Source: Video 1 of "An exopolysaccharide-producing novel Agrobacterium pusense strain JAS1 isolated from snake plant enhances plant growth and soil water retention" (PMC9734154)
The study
The authors isolated a bacterium, Agrobacterium pusense strain JAS1 (Gram-negative, rod-shaped), from leaf tissue cultures of the snake plant Sansevieria trifasciata. They describe its growth on different media, its motility, its exopolysaccharide, and test its effects on plants and soil.

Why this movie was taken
It is part of the basic description of how JAS1 grows on nutrient agar, where streaks spread as outgrowths the authors call swarms. It is a close light-microscope view of a swarm front on nutrient agar, with no plant present. No stain or fluorescent marker is described, so colours and bright or dark lines come from the optics. There is one view at a time: for about the first 8 s of the clip the front is shown with a black arrow marking a site at its edge; for about the next 8 s the marked site is shown magnified. The black borders are not part of the specimen. No scale bar or clock is visible in the frames supplied, and the magnification, frame interval and relation of playback to real time are not stated.

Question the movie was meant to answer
How are the bacteria arranged at and behind the swarm edge, and what movement, if any, can be seen there, particularly at the marked site?

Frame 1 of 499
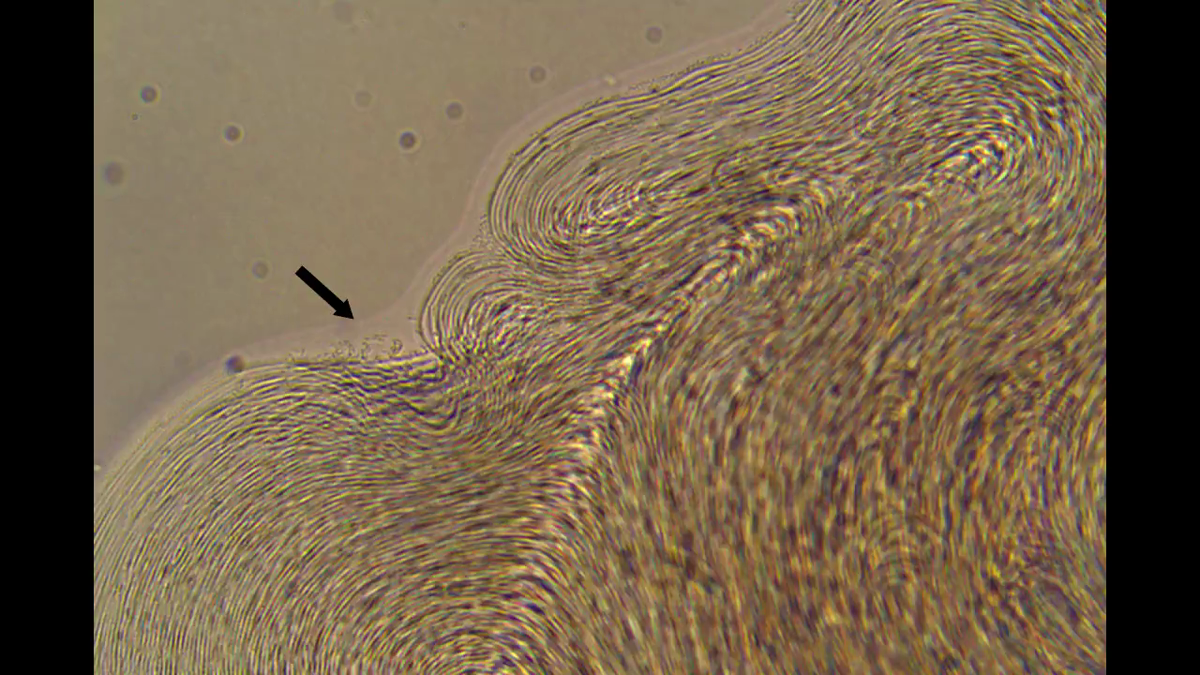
This is the advancing edge of a JAS1 colony on nutrient agar, where a sheet of rod-shaped bacteria meets uncolonised surface. Agrobacteria generally grow by adding wall at one pole, swim with flagella and secrete exopolysaccharide. A colony can therefore spread by active swarming in a thin liquid film, by growth pushing cells outward, or by sliding on secreted polymer. The movie asks how cells are arranged at this front and whether any of them move, especially at the arrowed site.

Here the bacteria are highly ordered. Long, nearly parallel strands, probably rods aligned end to end in chains or files, curve around rounded lobes and run along the margin rather than pointing outward. Such loops are what elongating, laterally confined strands would form by buckling, though a still image cannot exclude collective flow. Farther back, strands turn sharply along a fold-like seam, and beyond it the texture is coarser and less resolved, probably because cells lie in several layers.

At the arrow, in the notch between lobes, a few small cells or short clusters lie loose outside the ordered strands. A pale rim ahead of the bacteria probably marks fluid or exopolysaccharide, giving those cells a wet zone in which they might move. Motility itself cannot be judged yet.

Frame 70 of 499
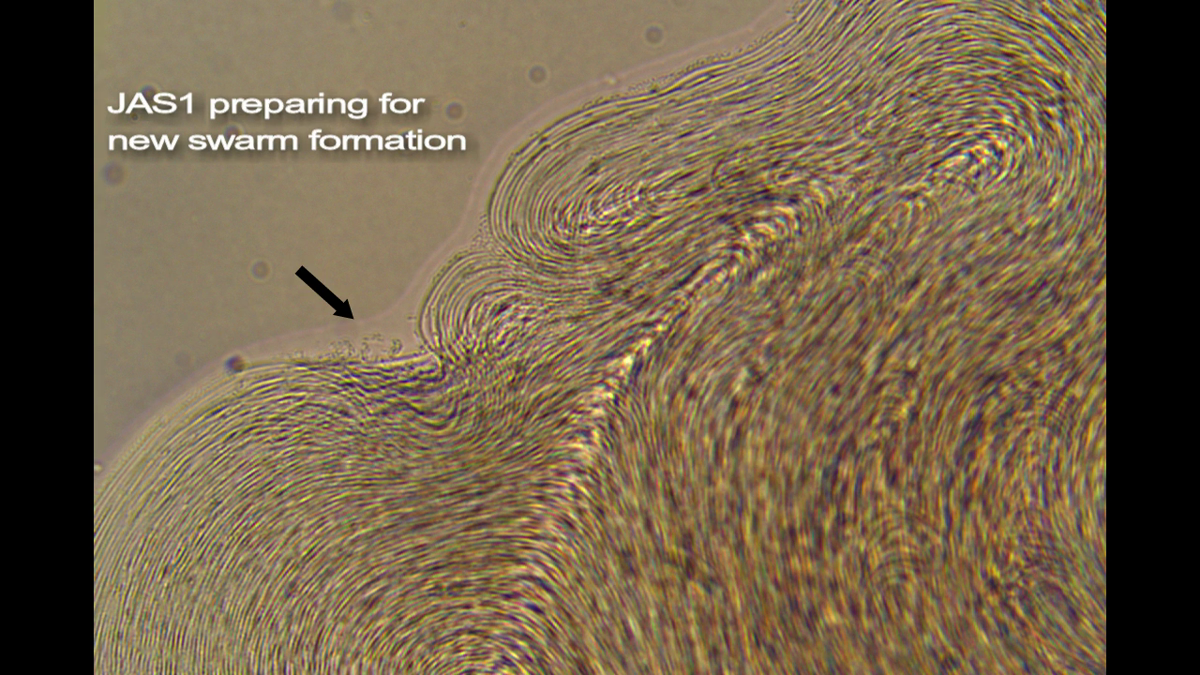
Most of the packed swarm front holds still over this stretch, roughly two seconds of playback. The strands on the large lobes keep their loops, the fold-like seam stays put, and neither the lobes nor the pale rim ahead of them advances. In actively swarming films of other bacteria, rafts of cells swirl and stream within seconds. If playback is near real time, this stillness argues against fast collective flow here and favours strands held by close packing and probably exopolysaccharide.

Two places next to the arrowed site are exceptions. In the notch, the loose cells shift slightly: the free end of their outermost row draws in, and a few cells at the far end of the patch change places. Just behind the notch, in the corner where the strands meet the base of the small lobe, short beaded cells within the packing shift by less than a strand's width. So the sheet is not equally rigid everywhere, and its sharply bent corner may be where the packing is loosest. I cannot yet separate weak swimming from Brownian jiggling. The authors' caption says JAS1 is preparing a new swarm at this site, but no outgrowth emerges yet, so that remains their interpretation.

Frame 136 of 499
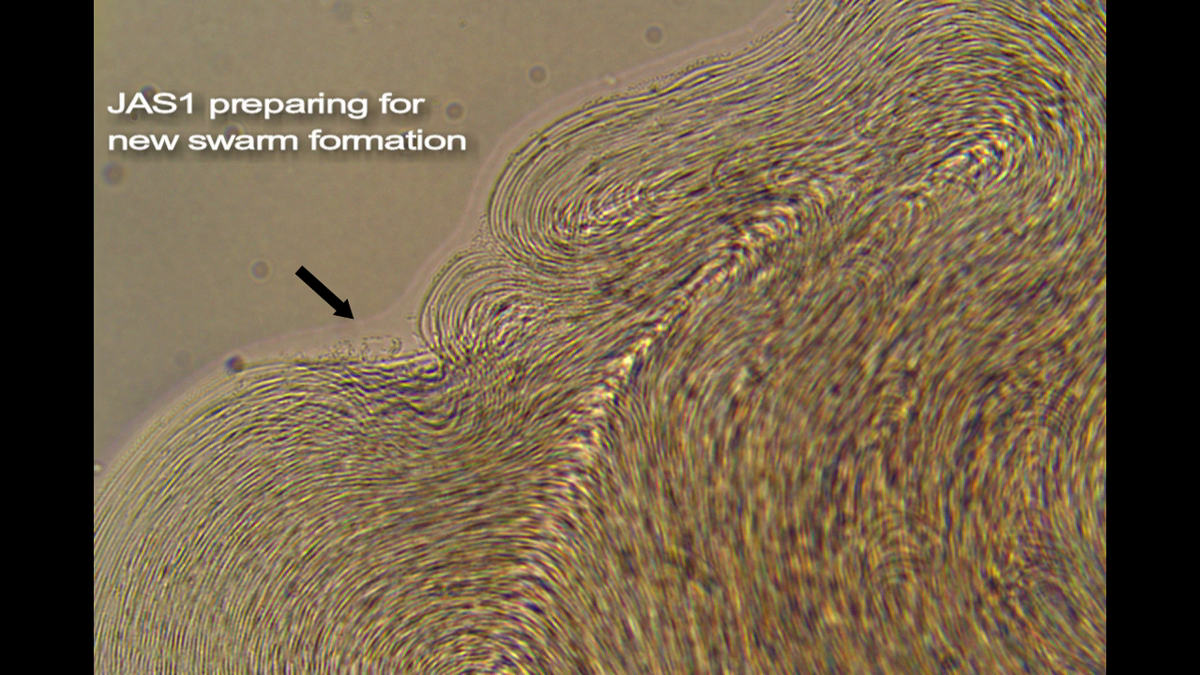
Cells rearrange on both sides of the swarm edge at the arrowed site while the rest of the packed front stays locked. In the notch, a broken scatter of short cells comes to look like a more continuous small arch. The row's two staggered files thin to nearly one as cells at its end come to lie across the gap towards a hooked group beside it. The arch lasts to the end of the interval, and the pale rim does not advance.

Just behind the notch, short cells in the packed corner seem to creep along the strands toward the base of the small lobe, and late in the interval a step-like kink appears in the strand nearest the edge. This is slow yielding over a few cells, not the streaming of an active raft. Growth pressure easing at a bend, or cells pushing with flagella into a loose spot, could both produce it.

Cells in a thin fluid pocket could shift by weak flagellar swimming, Brownian jostling or small local flows, and none makes a clear directed run yet. The arch might be cells held end to end or by polymer, or a chance arrangement. Nothing here is large enough to count as a new swarm outgrowth.

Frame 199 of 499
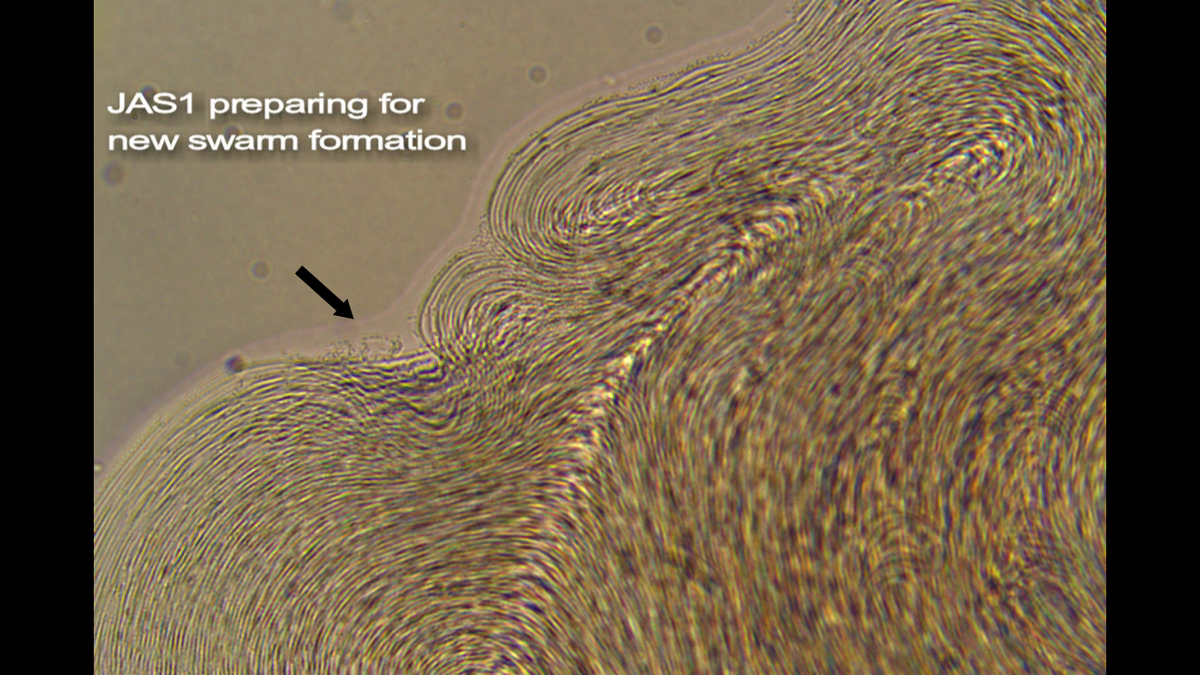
A single short cell now moves along the edge of the small lobe beside the notch, the first clearly directed displacement in this movie. It becomes distinct against the lobe's outer margin late in the interval and follows that curve away from the notch by two to three cell lengths in roughly half a second of playback. If playback is near real time, that is more than Brownian motion would normally carry a rod this size. Slow swimming in a thin film, or drift in a local flow along the margin, fits better.

The loose cells in the notch stay together, but their arch reopens: the end of the row draws back from the hooked group, then partly reaches across again, while one cell at the hook's outer end tilts out into the rim. Contacts that open and close within a lasting group suggest cells loosely held by exopolysaccharide or surface tension, or flexible files touching end to end.

In the packed corner just behind the notch, the kinked strand keeps its step and neighbouring short cells go on shifting slightly. Elsewhere the lobes and strand loops show no growth or bending, so nothing yet shows this site becoming a new outgrowth.

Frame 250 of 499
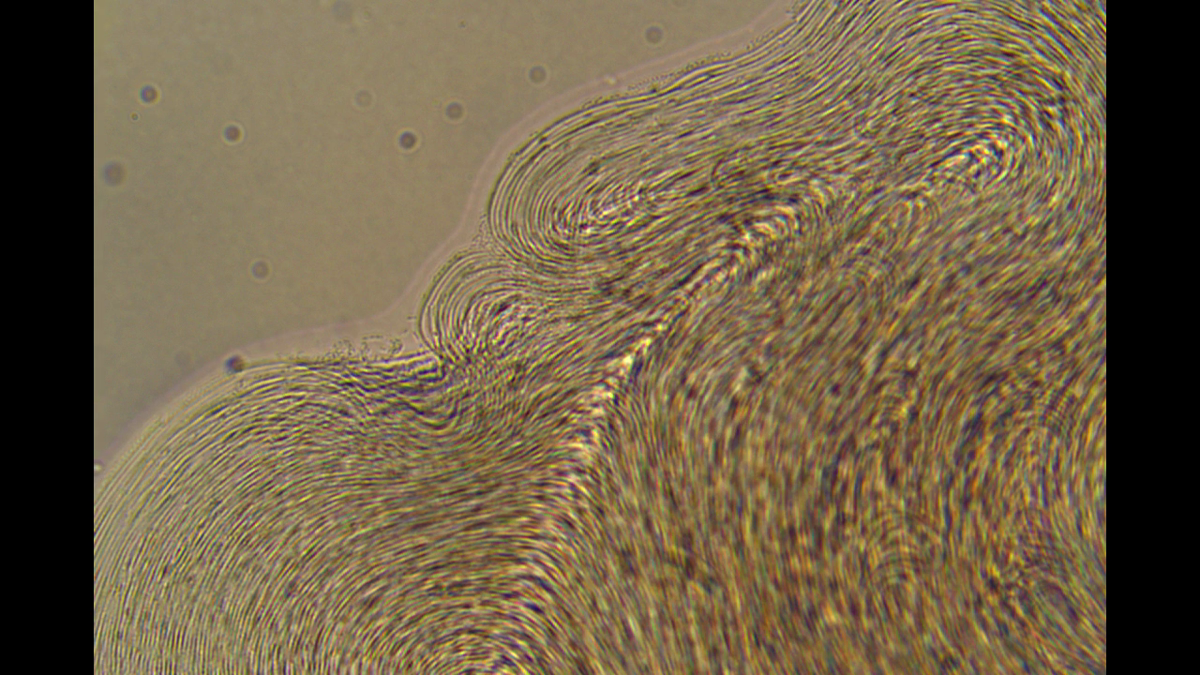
Individual cells at the swarm edge are now shifting away from their neighbours while the groups in the notch persist. The cell on the small lobe's margin continues along the curve by about two more cell lengths and slows almost to a stop. By the end a single short cell also lies free in the rim just beyond the hooked group, about one cell length from it, probably the cell that had been tilting out of its end. Neither cell crosses the rim's outer edge.

The beaded row and the hook remain, although the link between them is broken again. A loose grouping in fluid or soft exopolysaccharide, from which single cells can come free, fits this better than firmly joined chains. The slowing of the margin cell could mean that the film thins there or that it has been caught against the lobe or by polymer. Swimming and local flow both remain possible.

In the packed corner behind the notch, the kinked strand keeps its new shape and changes little more. The large loops and the fold-like seam do not move, and the rim does not advance. Mobile single cells are leaving their places, but there is no outgrowth yet.

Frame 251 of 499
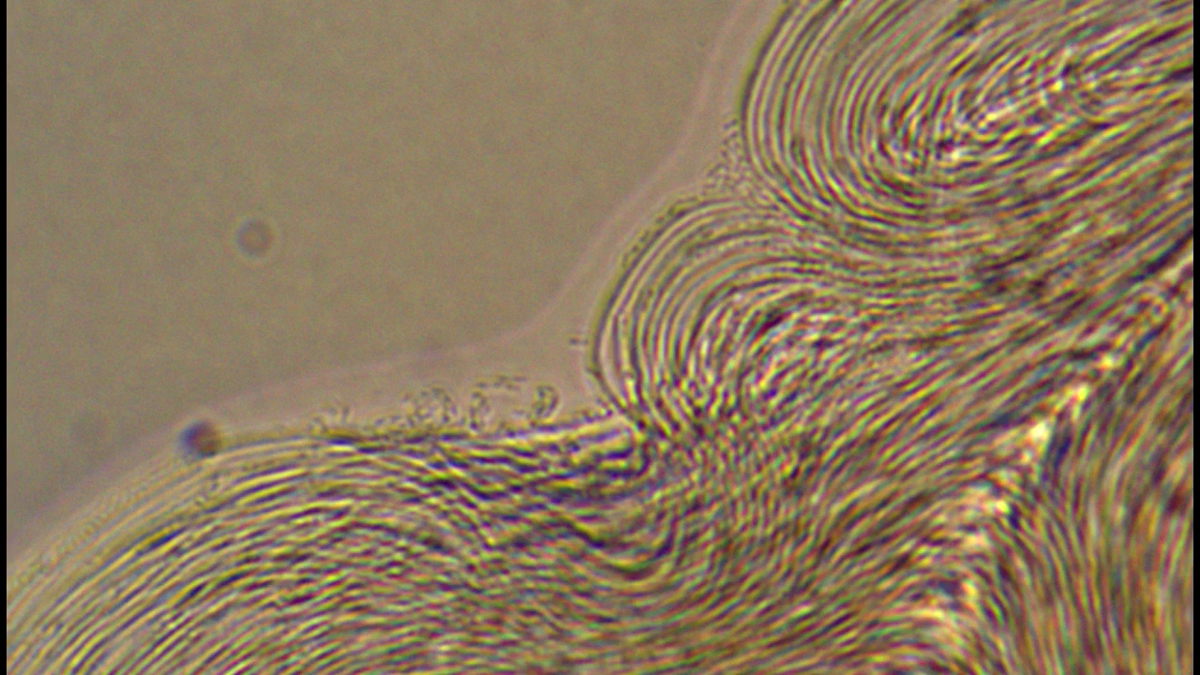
The bacteria have not changed in this one-frame step: the clip switches to a view of the marked site enlarged about twofold, so the larger lobes and wider rim are not growth. The footage also restarts. The row in the notch again has the two staggered files seen at the clip's opening, and the cell that had come free beside the hooked group is gone, so this is a replay rather than the next moment in time.

The enlargement shows the loose cells as small dots and short rods, some in curved or hooked rows, lying between the packed strands and the rim's outer edge. Such rows could be recently divided cells still touching end to end, or cells loosely held by exopolysaccharide.

Just behind them, strands are wavy and sharply bent where the lobes meet, whereas those on the lobes curve smoothly. That fits growing files being compressed and buckling between lobes, perhaps shedding cells into the notch. A few similar small cells sit in the next notch, so loose cells are not unique to the marked site.

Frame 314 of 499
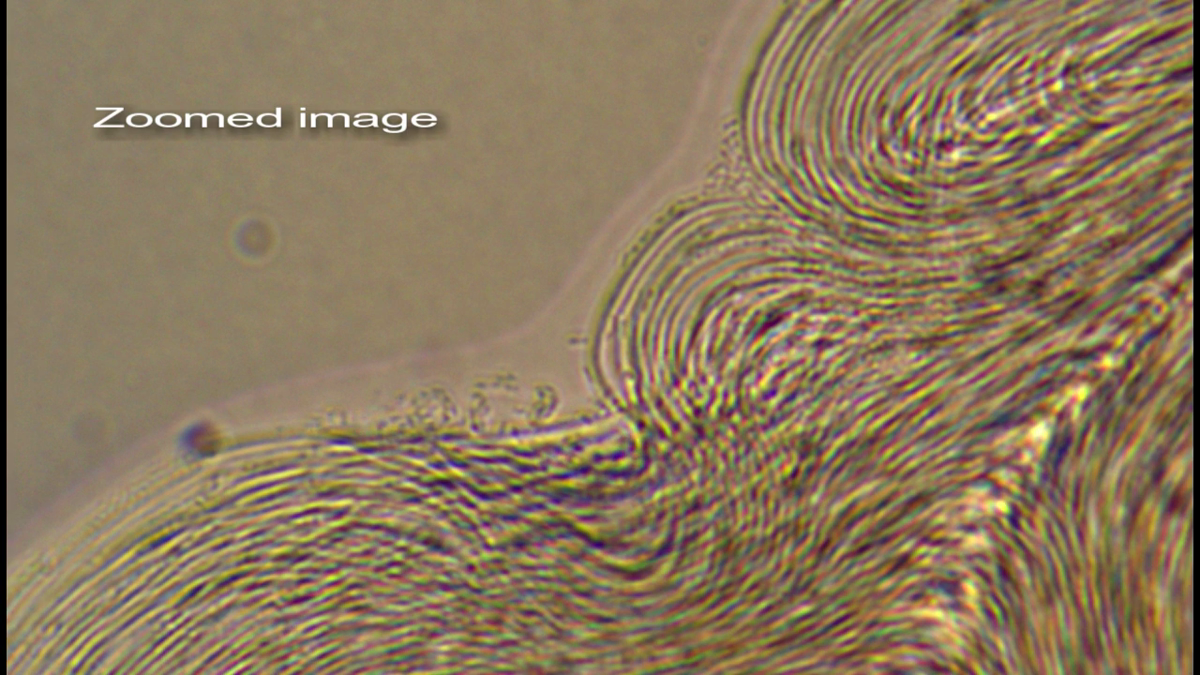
Replayed at higher magnification, the loose cells in the marked notch shift a little while their groups hold together. A rounded clump, a beaded row and a hooked group beside it all keep their positions and general outlines for about two seconds of playback. The outer file of the beaded row draws in by less than a cell length or so, and a few cells at the far end of the patch, away from the small lobe, change places. No cell swims out or crosses the rim.

The packed strands are not all locked. In the corner just behind the notch, against the base of the small lobe, short beaded cells shift within the packing by a fraction of a strand's width, and one smooth strand segment comes to look like two separate beads. The strands on the lobes do not move like this. A sharp bend is where ordered files would be expected to break and leave slack, so cells there may have room to move that others lack.

Small movements within lasting groups fit Brownian jostling of loosely linked cells, or weakly beating, hindered flagella. Because this is the same recording enlarged, it is not independent evidence.

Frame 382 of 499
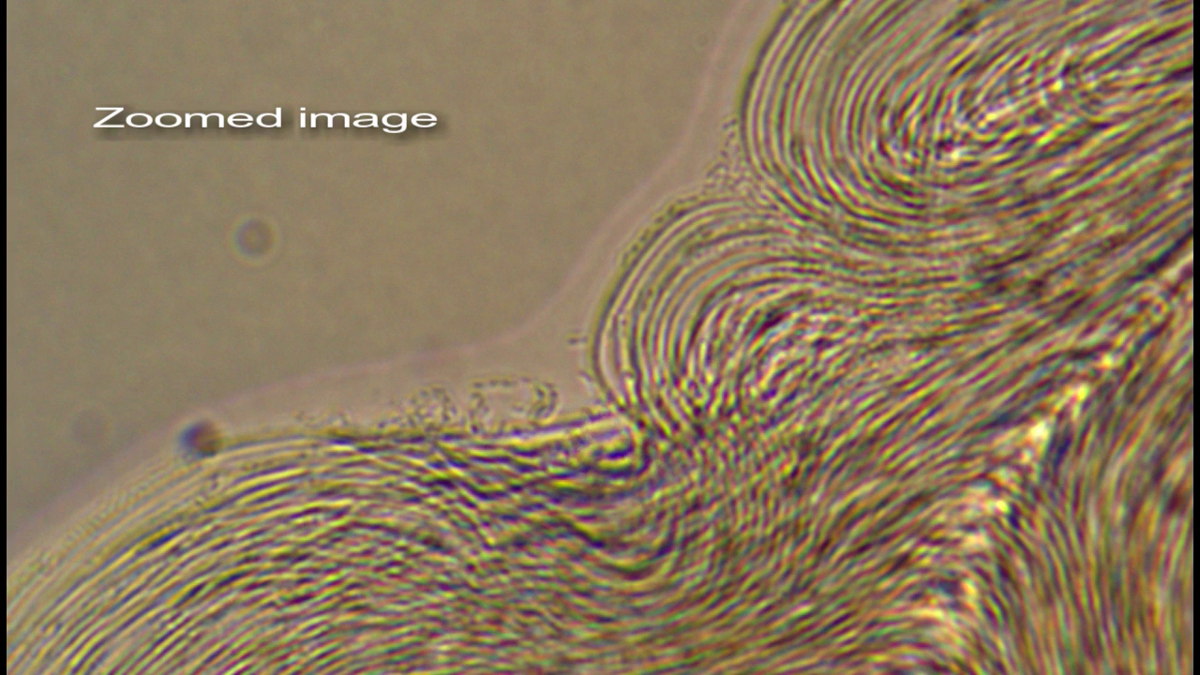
The loose cells and the packed corner behind them both rearrange in this interval. About midway, cells at the end of the beaded row extend across the gap to the hooked group, so the two come to look like one flattened loop, and that outline lasts to the end. The rounded clump next to it stays put, and neither the lobes nor the rim advances.

Close behind, short cells in the packed corner shift along the strands, and from just after the midpoint the strand nearest the edge develops a step-like kink that stays. Its neighbours change pattern with it. The kink is about a quarter of a strand spacing deep, larger than the slight drift of the whole image, which moves everything together. This looks like files slipping or breaking at a sharp bend. Release of growth compression is one possible cause and pushing by motile cells another; the movie does not report which.

Rows that meet without scattering suggest flexible files, probably touching end to end or held in soft exopolysaccharide. A slight change in height could also bring linking cells into focus. Growth is unlikely to close such gaps in seconds if playback is near real time. The loop is still not an outgrowth.

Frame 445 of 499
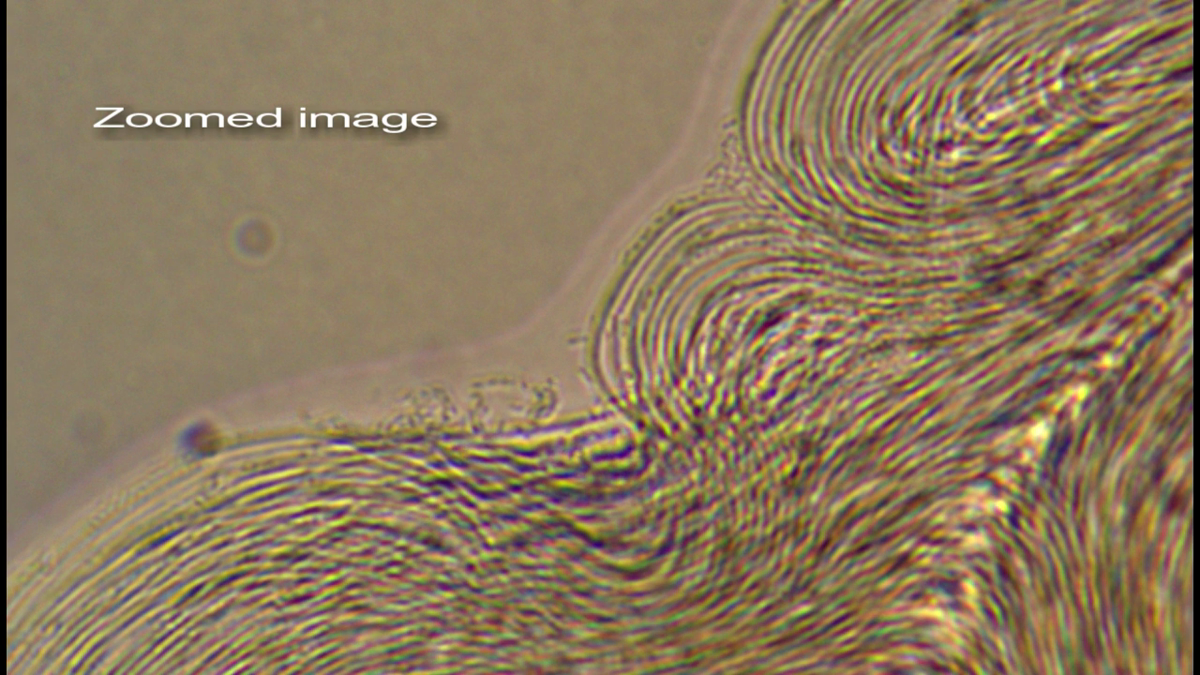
Single cells begin to separate at the swarm edge while the notch groups persist. Early on, the flattened loop opens again as the end of the beaded row draws back from the hooked group, and a cell at the hook's outer end tilts out into the rim. Late in the interval another short cell becomes distinct against the small lobe's margin and travels along it, away from the notch, by two to three cell lengths in roughly half a second of playback. Jostling alone would rarely give such a step if playback is near real time, so this cell is probably swimming slowly in a thin film or being carried by flow along the margin.

The reopening loop supports weakly linked rows rather than a growing structure.

Where the lobes meet just behind the notch, short cells in the packed corner keep shifting. The kinked strand keeps its step, and a darker strand beneath it comes to run unbroken for longer, as if files were settling back into line. The cross-hatched zone beside this, probably files overlapping in more than one layer, changes much less, and the large lobes not visibly at all. No new outgrowth forms.

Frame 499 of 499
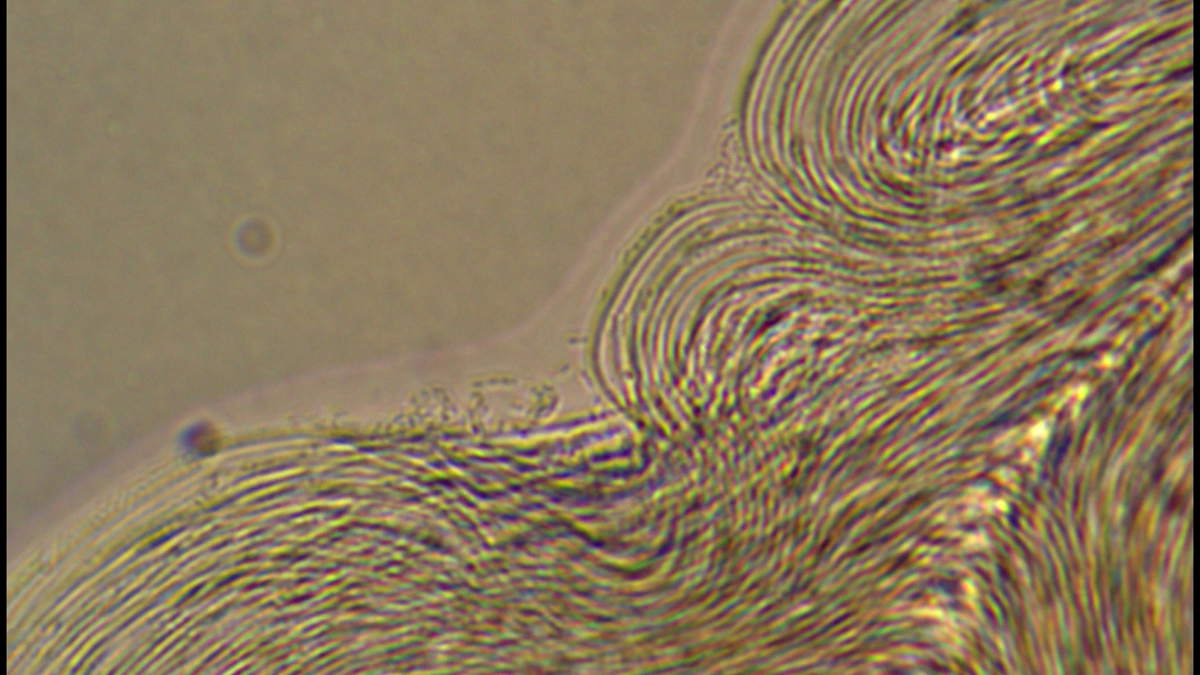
The swarm front ends with most of its sheet locked, but with single cells moved to new places at its edge. The cell on the small lobe's margin travels about two more cell lengths along the curve, then slows almost to a stop. At the hooked group, a single short cell ends up free in the rim, about a cell length from its neighbours. The beaded row and the rounded clump keep their places, and the large lobes, seam and rim do not move.

Mobility therefore seems to come in degrees. Cells in the rim can move singly, linked groups rearrange a little, and packed cells shift only in the sharply bent corner behind the notch, where the kinked strand keeps its altered shape. Brownian motion can explain the jostling within groups. The longer, curved path of the margin cell points instead to slow flagellar swimming or flow in a thin film, if playback is near real time.

The strands' curves fit earlier growth and buckling, but the movie shows neither directly. It also shows no new outgrowth, so whether this site seeds a swarm would need a longer, timed recording, and testing flagella would need non-motile mutants.

